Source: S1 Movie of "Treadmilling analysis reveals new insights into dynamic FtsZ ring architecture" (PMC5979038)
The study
The authors put purified, membrane-targeted versions of FtsZ, the tubulin-like GTPase of the bacterial division machinery, on flat supported lipid bilayers (E. coli polar lipids on glass). They test how protein amount, GTP, magnesium and the position of the membrane anchor affect what the protein does, without its natural anchor FtsA. There are no cells in the sample.

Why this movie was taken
It is the basic description of the system. The protein is FtsZ-YFP-mts, in which YFP and a membrane-targeting sequence are fused at the C-terminal end of FtsZ, at 0.5 µM. According to the text, 4 mM GTP and 5 mM Mg2+ were added to trigger assembly. Single panel, greyscale, TIRF microscopy: bright signal is YFP-tagged FtsZ at or very near the membrane. One frame every 10 s; the printed clock (min:s) runs from 00:00 to 35:00, given as time after GTP and Mg2+ addition, although the methods say time zero was set by a threshold of surface brightness. Scale bar 2 µm.

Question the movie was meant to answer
After GTP is added, does the protein on the membrane become organised, into what forms, and how do these change with time?

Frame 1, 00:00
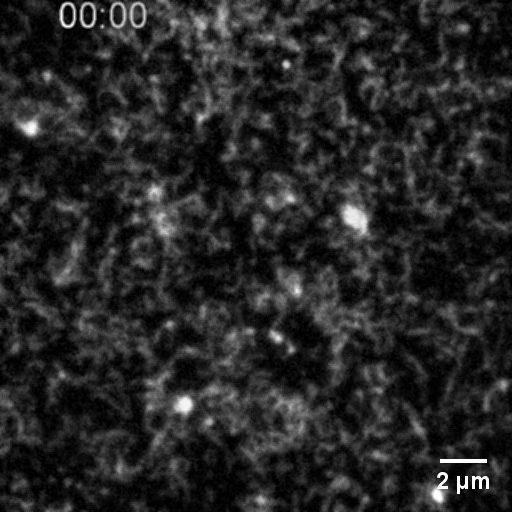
FtsZ is a bacterial relative of tubulin. With GTP bound, its subunits join head to tail into polar protofilaments, and each joint completes a GTPase site that, helped by Mg2+, hydrolyses the nucleotide and loosens the contact, so the polymers constantly exchange subunits. In cells FtsA and ZipA tether these filaments to the membrane at the division site. Here the membrane-targeting sequence replaces them, so any order that emerges must come from FtsZ, its nucleotide cycle and its attachment to a flat bilayer. The experiment asks whether that is enough to organise filaments, and in what forms.

At clock zero FtsZ has already assembled on the membrane: dim, short, often curved threads, about 1–2 µm long, lie in all directions among hazy patches and nearly empty membrane. This fits a start time set by surface brightness rather than by GTP addition. Even the thinnest threads are blurred by diffraction, so each could be one protofilament or a few side by side. Some threads bend into arcs or loose loops about 1 µm across, perhaps reflecting intrinsic filament curvature, though chance crossings could look similar. The few compact bright spots are probably protein aggregates or membrane defects. One frame cannot show whether subunits are turning over or filaments moving.

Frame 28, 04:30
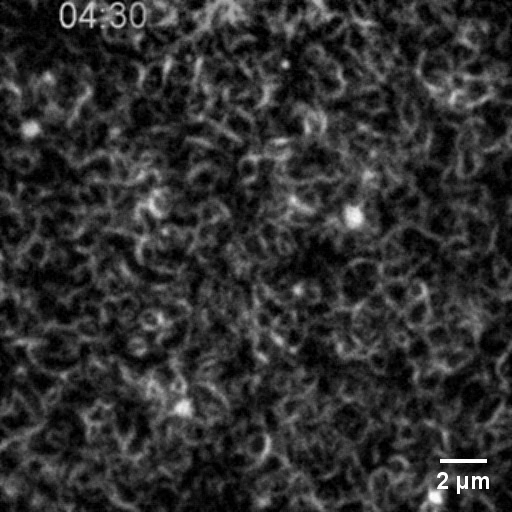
FtsZ is going from scattered threads to a denser carpet of curved filaments, some bent into nearly closed rings. Over these four and a half minutes the hazy patches resolve into sharper arcs, most clearly from about 03:00, and by 04:30 many loops about 0.8–1.7 µm across enclose darker membrane. Their recurrence across the field strengthens the case for curvature over chance crossings, though some loops may still be meshes of overlapping threads. Probably more subunits are joining from solution, and neighbouring filaments associate laterally into brighter, better-defined strands that follow their preferred curvature on the flat bilayer.

Individual threads and arcs rarely persist between views 40–50 s apart, while the brightest compact spots stay put, as aggregates or defects would. The filament layer is therefore being remodelled as it builds up. Treadmilling, known for FtsZ anchored by FtsA on bilayers, could do this, but so could filament diffusion or detachment and regrowth; no directed movement can be followed here.

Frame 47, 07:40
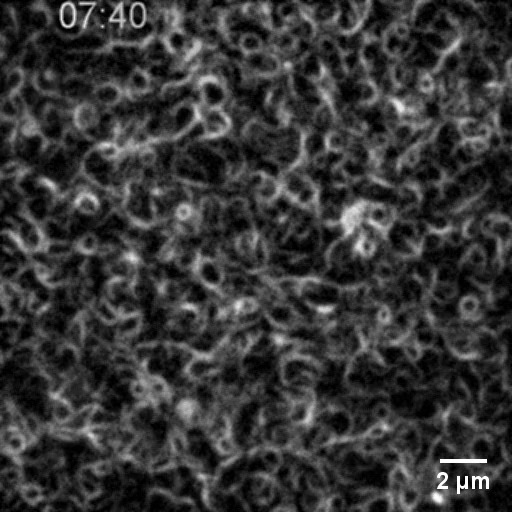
FtsZ filaments are now closing into discrete rings, alongside longer curved strands. By 07:40 many well-outlined rings about 0.7–1.2 µm across stand apart from the mesh, with haze between them reduced, which makes chance crossings a poor explanation for most. The sharpening is gradual and clearest from about 06:40. Probably curved filaments lengthen and associate sideways, so an arc can meet its own tail and wrap over itself; one nested, concentric pattern at 06:40 fits that. Other strands run 3 µm or more without closing.

Most rings seen in one view cannot be recognised 30 s later, so order is growing while individual structures remain short-lived. In those that last from one frame to the next, the uneven signal around the rim shifts clockwise, on average by about 40° in 10 s (roughly 25 nm/s, still imprecise). One shared direction means the filaments share a handedness and polarity on the membrane. Treadmilling would produce it: the same chimera treadmills around rings at about 35 nm/s in other work (PMC7320174).

One correction: the compact spots are not all permanent. One fades by 07:10–07:40 and another dims, while rings gather against the brightest, so some may be exchangeable FtsZ clusters, though bleaching could contribute.

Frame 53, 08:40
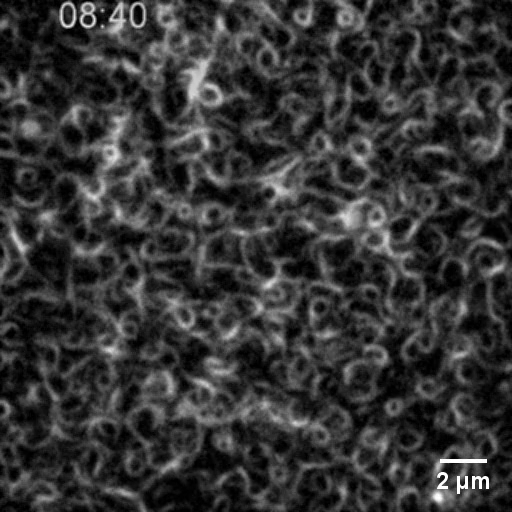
The FtsZ layer keeps turning over at roughly steady density, and some compact rings outlast the open strands around them. One small ring, about 0.7 µm across, stays in place throughout the minute, though it dims. Nearby, a long strand ending in a loop condenses at that end by 07:50; the strand fades over the next 20 s or so, while a ring of about 0.8 µm is clear there from 08:10 to 08:40. This qualifies my earlier remark on lifetimes: most structures are brief, but a minority of rings last 40–60 s.

Closure probably helps because a growing end can follow the ring's own curved track, replacing subunits lost elsewhere; local pinning to the membrane could also hold rings in place. The rims still drift clockwise on average, which fits polymers circulating while the ring itself stays put. Closure is not final: a ring of about 1 µm appears as an open hook at 08:20, then a closed ring is there again at 08:30, beside a brightening strand that suggests lateral bundling.

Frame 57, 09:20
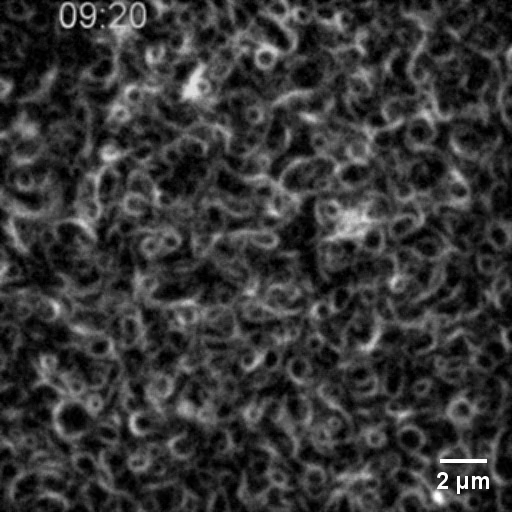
FtsZ rings are still being built and lost while the layer's overall density holds roughly steady. The ring beside the brightening strand, closed at 08:40, is an open hook at 08:50 and barely traceable at 09:00. A smaller ring, roughly 0.6 µm across, is visible at almost the same place by 09:10–09:20. GTP hydrolysis probably weakens subunit contacts so that the ring opens, and the dense strand may supply filaments or pin new ones. That strand persists throughout as a compact wedge, so it could be a stable bundle or an aggregate.

Another ring, about 1 µm across, stays in place for the full 40 s, and its rim is brighter and rounder by 09:10–09:20, consistent with filaments being added around it. Elsewhere an arc at 09:00 gives way to a ring about 1.8 µm across by 09:10, clearer at 09:20. FtsZ curvature is therefore permissive, allowing closure at different sizes. Too few rings can be followed through these 40 s to test the clockwise drift again.

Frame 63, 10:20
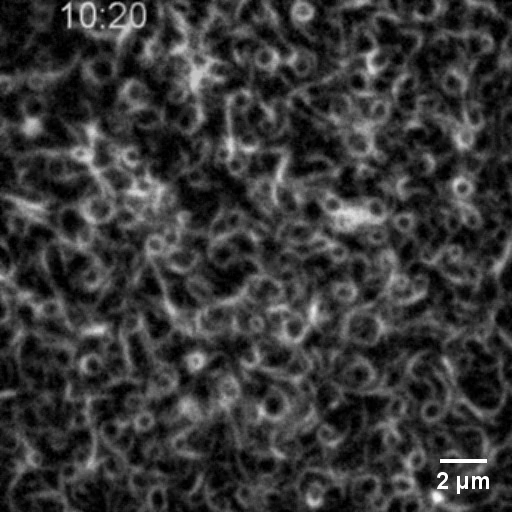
FtsZ is joining rings, strands and dense clusters into a more connected network, while most individual structures still turn over. A small ring, about 0.8 µm across and one of a touching pair at 09:20, can be followed to 10:20. From about 09:50 a strand runs off it, becoming a nearly straight, roughly 2.5 µm tail by 10:10–10:20. Other fairly straight strands 2 µm or longer appear nearby. Lateral bundling may stiffen filaments against their curvature, or attachment at both ends may hold them straight; intrinsic curvature clearly does not dictate every shape.

The dense wedge stretches by 09:30–09:50, then becomes a branched node, which makes an inert aggregate less likely and a remodelling bundle more so. Rings also persist against another dense cluster, consistent with pinning or local filament supply. The 1.8 µm ring is gone by 10:20, so closure alone does not ensure survival. Rims of the traceable rings keep shifting clockwise, about 30° in 10 s, but whether this tail feeds its ring or peels from it cannot be told.

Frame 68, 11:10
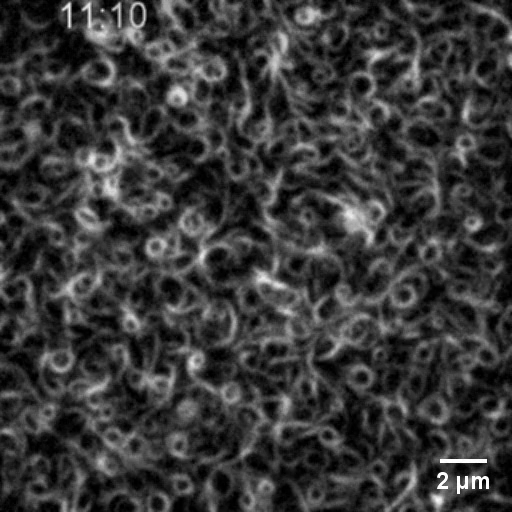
Small FtsZ rings are outliving the strands attached to them. The ring that carried the straight tail stays in place to 11:10, nearly two minutes after it was first followed. Its tail breaks up by 10:30 and is gone by 10:40, while its rim looks brighter and thicker by 10:50. The ring therefore does not need the tail to survive. It is probably maintained by subunits from solution or by short filaments wrapping around it, though tail material could also have been drawn in.

About 1 µm away, a faint loop at 10:40 becomes a brighter, roughly 1 µm ring by 11:10, with a curved strand alongside, again suggesting filament addition. A larger loop, about 1.8 µm across at 11:00, is mostly an open arc ten seconds later. Tight curvature or thicker rims may favour persistence, but these are few cases. The abrupt field-wide sharpening by 10:30 is probably focus, not new order. Clockwise circulation continues in the rings that can be followed.

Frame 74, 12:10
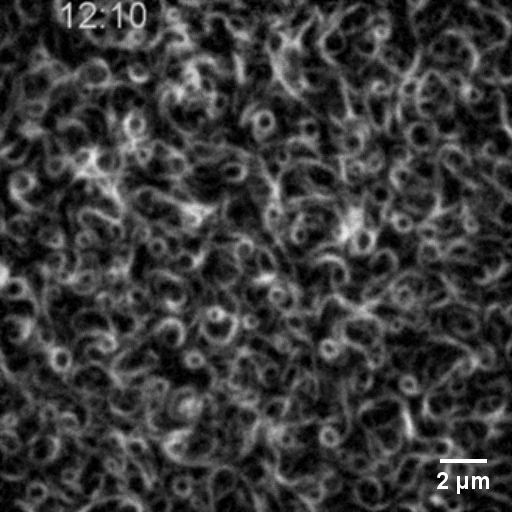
FtsZ is converting curved strands into rings while new bundled junctions form. Near one edge, an open C-shaped strand at 11:50 curls inward at 12:00 and by 12:10 ends in a roughly 0.9 µm ring with a tail. This supports the earlier idea that a curved filament lengthens or slides along its own arc until it meets itself. Rings across the field again circulate clockwise, so a growing end that follows this one-handed path would close in the same way.

Rings also change without being lost. One about 1.1 µm across stays in place all minute, its rim thickening by 11:50, then looks slightly smaller by 12:10, perhaps as inner turns are added or outer ones lost. A compact bright ring opens into a dimmer one with a clear lumen. Another bright ring dims by 11:30 yet remains traceable at the same spot to 12:10, so a thick rim is not essential for persistence, as I had suggested.

Elsewhere a roughly 2 µm bundle appears by 11:30 and lasts to 12:10, and strands gather into a bright wedge by 12:00, probably through lateral association.

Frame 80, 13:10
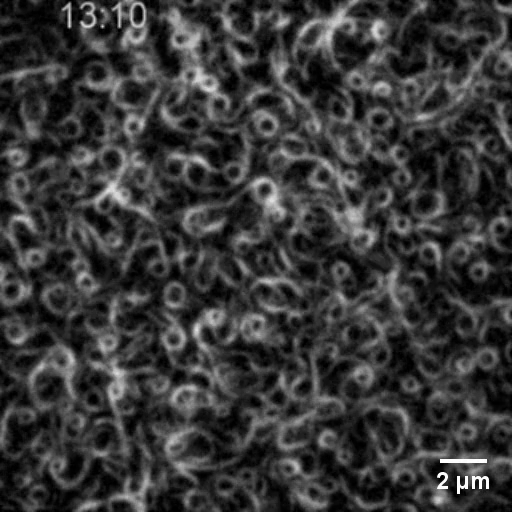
FtsZ is now dismantling several dense junctions while rings keep forming around them, so bundling is reversible and the system is not simply heading toward an ever more connected network, as I implied at 10:20. The bright wedge thins from 12:30, leaving a fairly straight strand, about 4 µm long by 13:00 and joined to a ring. Ten seconds later that strand is gone; a shorter curved tail from the ring runs toward a hairpin-like loop. Bending, sliding or disassembly with regrowth could explain this. Another hazy cluster gives way to distinct rings from about 12:50. Hydrolysis and subunit exchange probably loosen lateral contacts, freeing filaments to curve or re-polymerise.

Elsewhere a small ring gives way to an open arc by 12:20, and a ring with a curved tail is back nearby by 12:50, lasting to 13:10. A ring about 1 µm across stays in place all minute, so the layer still mixes durable rings with short-lived strands. The clockwise drift of the rims is now firmer, about 40° in 10 s or 25–30 nm/s, so a ring can hold its site while its polymers move round it.

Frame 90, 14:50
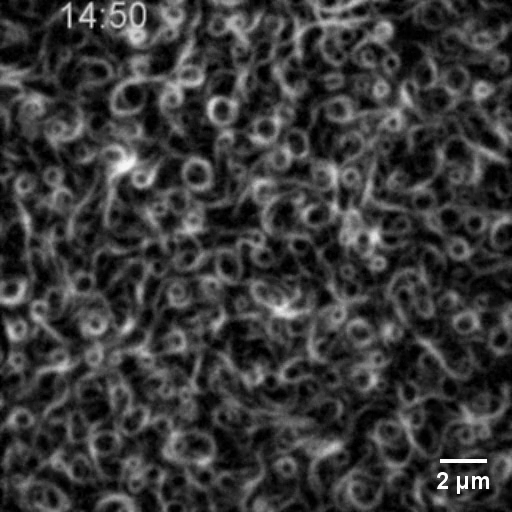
FtsZ keeps rebuilding strands, rings and bundles at the same few sites, whether from the same filaments or from subunits in solution. The hairpin-like loop seen at 13:10 becomes a tailed ring by 13:30. By 13:40 it is a compact ring about 0.9 µm across, and something ring-like remains there, fainter, at 14:50, consistent with a curved strand winding up on itself. A nearby ring of about 1.2 µm is well formed at 14:00. By 14:20–14:30 it continues into a long arc that reaches a small hooked loop, and by 14:50 two separate rings stand there. Opening and reclosure of one filament would explain this, although a strand could also have docked and detached.

Bundling remains reversible: a node with radiating strands lasts to 13:40, gives way to a ring beside a straight strand by 14:00, and a bright junction condenses almost there by 14:30–14:50. Another bundle appears by 14:00 and lasts to 14:50. A ring below them stays in place throughout, so durable rings coexist with this turnover. Clockwise circulation within the rings continues at the same pace.

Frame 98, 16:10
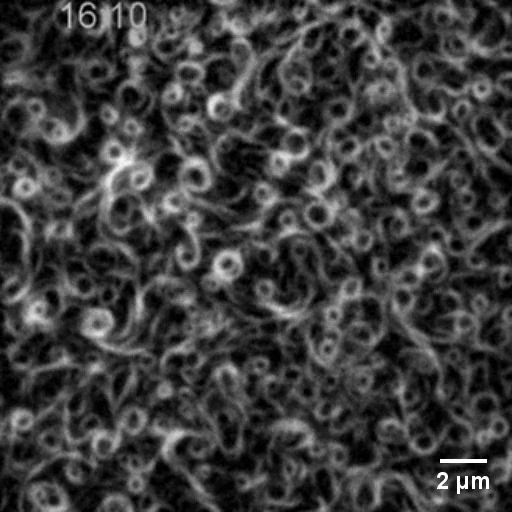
FtsZ is building thicker rings from looser loops, while much of the mesh around them is replaced. An elongated, thin loop about 1.5 µm long at 14:50 brightens by 15:30, and by 16:00–16:10 it is a round, thick-rimmed ring about 1.2 µm across with a narrower lumen. Another ring loosens into a hook around 15:20–15:30, then is a bright, tailed ring by 16:00. Probably curved filaments wrap onto an existing turn and associate sideways, with their preferred curvature tightening the loop.

Three other rings, each about 1.2 µm across, stay in place for the full 80 s; one gains a broad strand against its rim by 16:00–16:10. Some bundles are less stable: one straightens at 15:00, thins by 15:40, and only a curved strand lies near its site at 16:10, although the older bright junction survives as a branched node.

Rims still shift clockwise by about 35° in 10 s, so filaments are winding onto tracks that circulate in a single direction. Whether the added material comes from neighbouring strands or from solution cannot be told.

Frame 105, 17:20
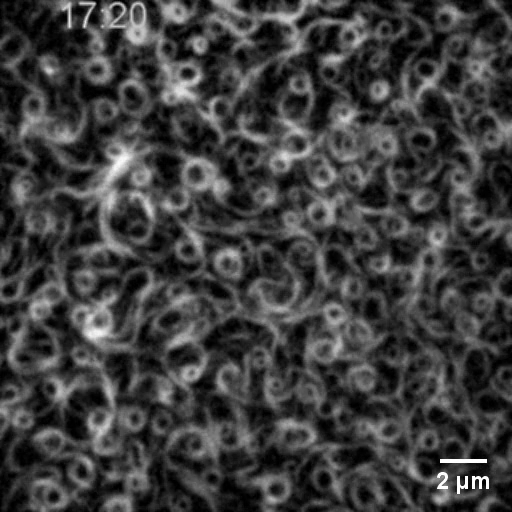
FtsZ is rebuilding its long-lived junction into a thick curved bundle. The node seen at 16:10 extends by 16:40 into a broad arc several micrometres long. From 17:00 a second arc brightens opposite it, and by 17:20 the two outline a loop about 2 µm wide. Lateral association probably reinforces the bundle, its breadth opposing tight curvature, while filaments at its edges still bend. The ring at its upper end, distinct until 16:40, is then partly covered by the bundle, but its faint lumen can still be made out at 17:20, so overlap is more likely than merging.

This bundle site has now lasted nearly three minutes, so a bundle can last as long as many rings. Others are briefer: a hazy parallel band at 17:00 is only thin strands by 17:20.

Rings also differ in fate. A thick one beside the bundle stays in place, another nearby fades from 17:00, and an oval ring blurs into the mesh around 17:00, then is clear again at the same site by 17:10–17:20, suggesting repair or regrowth. Clockwise circulation continues, about 45° in 10 s, whether or not a bundle presses on the rings.

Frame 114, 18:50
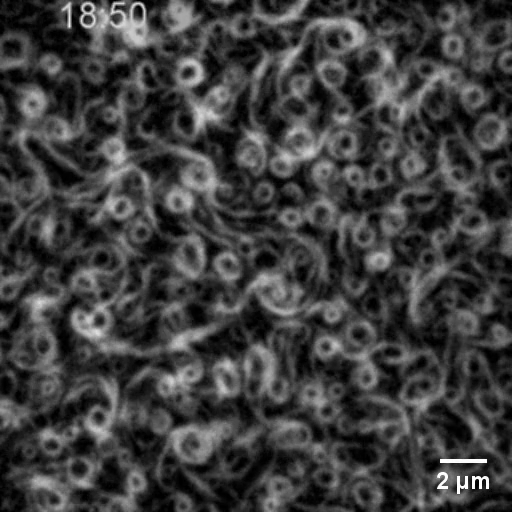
FtsZ is taking apart the thick bundle it had just built, while smaller rings persist or form around it. The broad arc extends a curved arm to the neighbouring thick ring by 17:40. The roughly 2 µm loop then opens, and by 18:00–18:20 its dense end is a compact node with radiating strands. By 18:40 this has thinned to a small ring and looser filaments, and two rings stand where the loop was. Weakened lateral contacts and subunit turnover probably freed filaments to curve more tightly, but whether the new rings reuse bundle material is unknown.

The thick ring stays in place throughout, and by 18:40–18:50 the arm hugs its outer edge, a plausible route for adding turns. Another ring also survives the loss of an adjoining junction, while a new junction condenses nearby from 18:20. Elsewhere a strand more than 6 µm long extends from a ring pair toward a coil by 18:40. Long-range linkage and tight closure thus continue side by side, and ring rims still circulate clockwise, near 30 nm/s, as treadmilling along them would produce.

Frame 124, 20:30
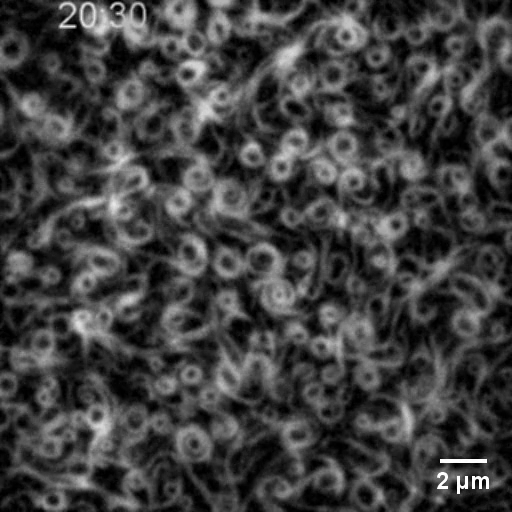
FtsZ is winding loose, tailed strands into compact rings, some with nested walls, while the bundles linking rings come and go. In a field of parallel strands, a coil with a trailing tail appears by 19:40; by 20:30 the tail is gone and a thick ring about 1.5 µm across remains. Nearby, an arched strand closes into a similar ring between 20:10 and 20:30. The coil near the end of the long strand noted earlier loses its outer arms and becomes concentric, as much of that strand fades after 20:10. These sequences support filaments growing or sliding along their own curve and stacking turns sideways, although subunits from solution could build the walls too. The steady clockwise circulation of the rims gives such winding a single sense.

A straight band forms between several rings by 19:10–19:20, then thins, leaving separate rings by 20:30. Lateral contacts can therefore loosen without destroying the rings they join. Bundling continues elsewhere: strands gather into a dense junction by 20:00 that persists to 20:30.

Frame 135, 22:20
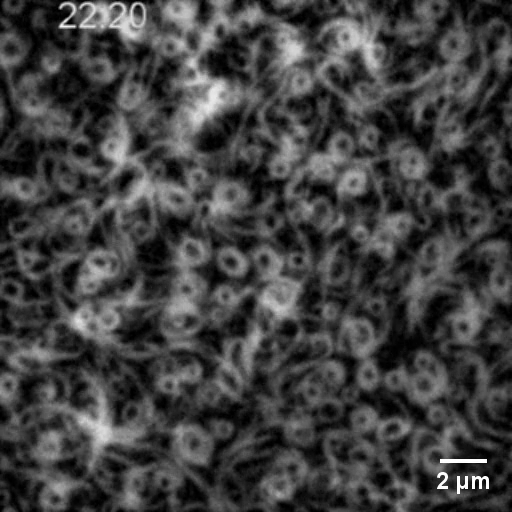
FtsZ bundles now incorporate or replace rings at several sites, while rings outside them continue to tighten. A dense junction thickens beside and over its attached ring, and by 21:40–22:20 it is a broad bright band with the ring's lumen largely obscured. A separate neighbouring ring fades after 21:40, and the membrane next to the band is nearly empty by 22:20. Probably lateral association gathers nearby filaments, though local disassembly could also clear that membrane. A second junction becomes a star-shaped node by 22:20 as the small ring at its centre is lost, so rings do not always outlive the bundles they join.

Away from the bundles, a ring with a trailing arm becomes compact by 21:10–21:20 and stays thick-walled to 22:20. Another, about 1.6 µm across, opens into a hook around 21:20, then is a roughly 1.2 µm ring by 22:00, consistent with hydrolysis-driven opening followed by tighter reclosure. Its neighbour persists throughout. Rings as a group have become more durable: over the last few minutes about half still hold their site a minute later, against roughly a tenth at 5–8 min. They are not frozen, because their rims still shift clockwise by about 35° in 10 s.

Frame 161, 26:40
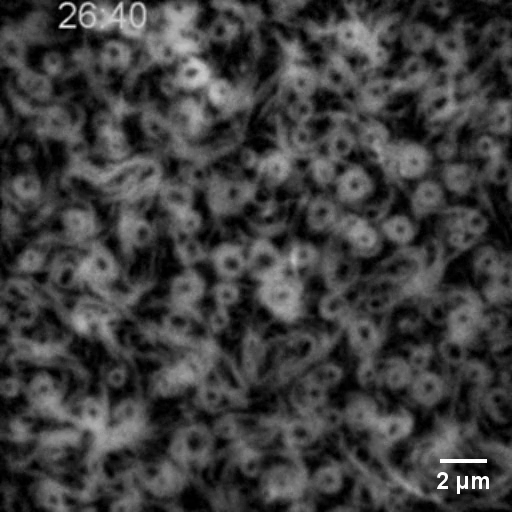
FtsZ is shifting toward thicker-walled, longer-lived rings, and some of its dense bundles are giving way to rings. The broad band that had obscured its attached ring breaks up by 23:50 into two bright rings, both still there at 26:40, so that bundling was reversible, not a lasting takeover of rings as my last note might suggest.

In the central group, several rings about 1–1.4 µm across keep their places for the full 260 s, and about half of all rings now last two minutes. Walls average about 0.43 µm, up from 0.32 µm at 7–10 min, around a lumen that stays near 0.4 µm. The finest strands remain as narrow as before, so soft focus does not explain this. Filaments are probably packing side by side onto the outside of existing turns. The rims still circulate clockwise, about 40° in 10 s, so these lasting rings keep moving internally.

Bundling still competes. The star-shaped node survives but becomes more diffuse, and two touching rings within a strand cluster at 26:00 give way to a folded, multistranded ribbon by 26:40, probably through opening and realignment. By 25:00–25:40 a sharp, nearly straight thread also lies near one corner. It could be a tight bundle or a membrane defect.

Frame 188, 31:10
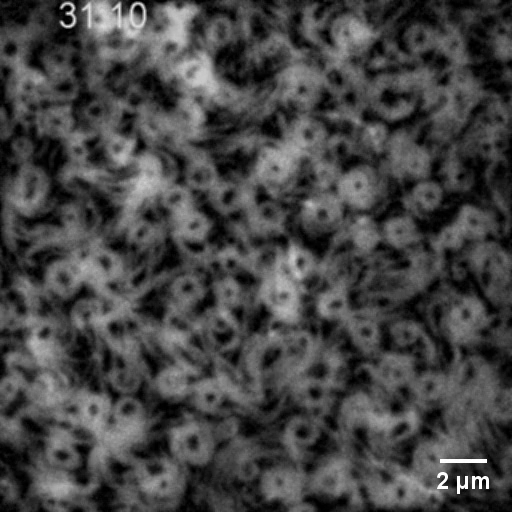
FtsZ is holding many thick-walled rings in place while the strands and junctions between them keep rearranging. Several rings about 1.2–1.7 µm across, including the well-separated ones beside the aligned strands, keep their sites for the full 270 s with small, clear lumens. Probably many filaments packed side by side make such rings tolerant of subunit loss. Their polymers are still moving: the uneven signal along the rims shifts clockwise by about 35° in 10 s, roughly as before, although it stands out less in broad walls.

Persistence does not mean fixed geometry. One ring widens from about 1.3 µm to an oval roughly 2 µm long, its lumen opening by 28:10, so rings can relax as well as tighten. A central ring that was prominent until 28:10 has dwindled by 31:10, qualifying my emphasis on that group's stability.

The folded ribbon condenses into a dense, fan-shaped bundle by 28:40. A star-like junction gathers below a ring pair by 27:20 and loosens by 31:10, yet both rings remain. The sharp thread near the corner keeps its site, and similar beaded threads show among the rings. With circulation continuing and no general disassembly, GTP is probably not yet limiting.

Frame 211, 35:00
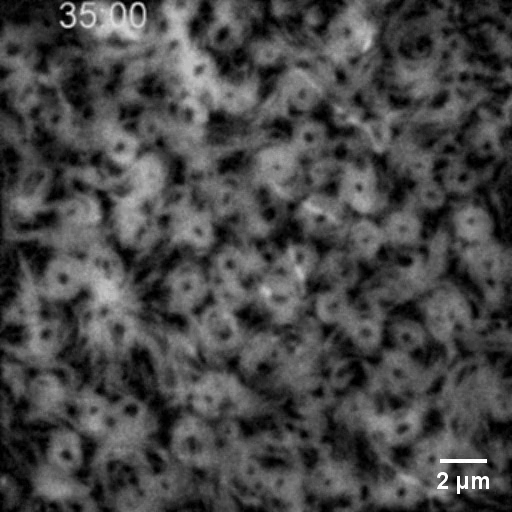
FtsZ ends the movie as a crowded, still-moving layer of thick-walled rings, not a static lattice. Ring walls now average about 0.5 µm around lumens of about 0.4 µm, so the rings have grown outward to about 1.45 µm across. Several, including one near the middle about 1.8 µm across, keep their sites for the whole 230 s. Beside it, a ring with an open lumen still wide at 34:20 has a broader wall and smaller lumen by 35:00, consistent with filaments also packing inward in this case. The widened oval ring, by contrast, is dim and incomplete by the end.

Lateral association remains active: a star-like junction below a ring pair becomes a bright node by 33:40 and keeps radiating strands to 35:00. The thin, sharp threads, present since about 25 min, now include kinked ones linking bright spots, clearest from 32:20; they could be tight bundles, aggregates or membrane defects.

Within this movie, FtsZ carrying its own membrane anchor goes from scattered threads to rings without FtsA. The rims still shift clockwise by about 40° in 10 s, the same sense and pace as at 12 min, so the rings are probably treadmilling vortices to the end and GTP remains available. Exchange of individual subunits is not measured directly.

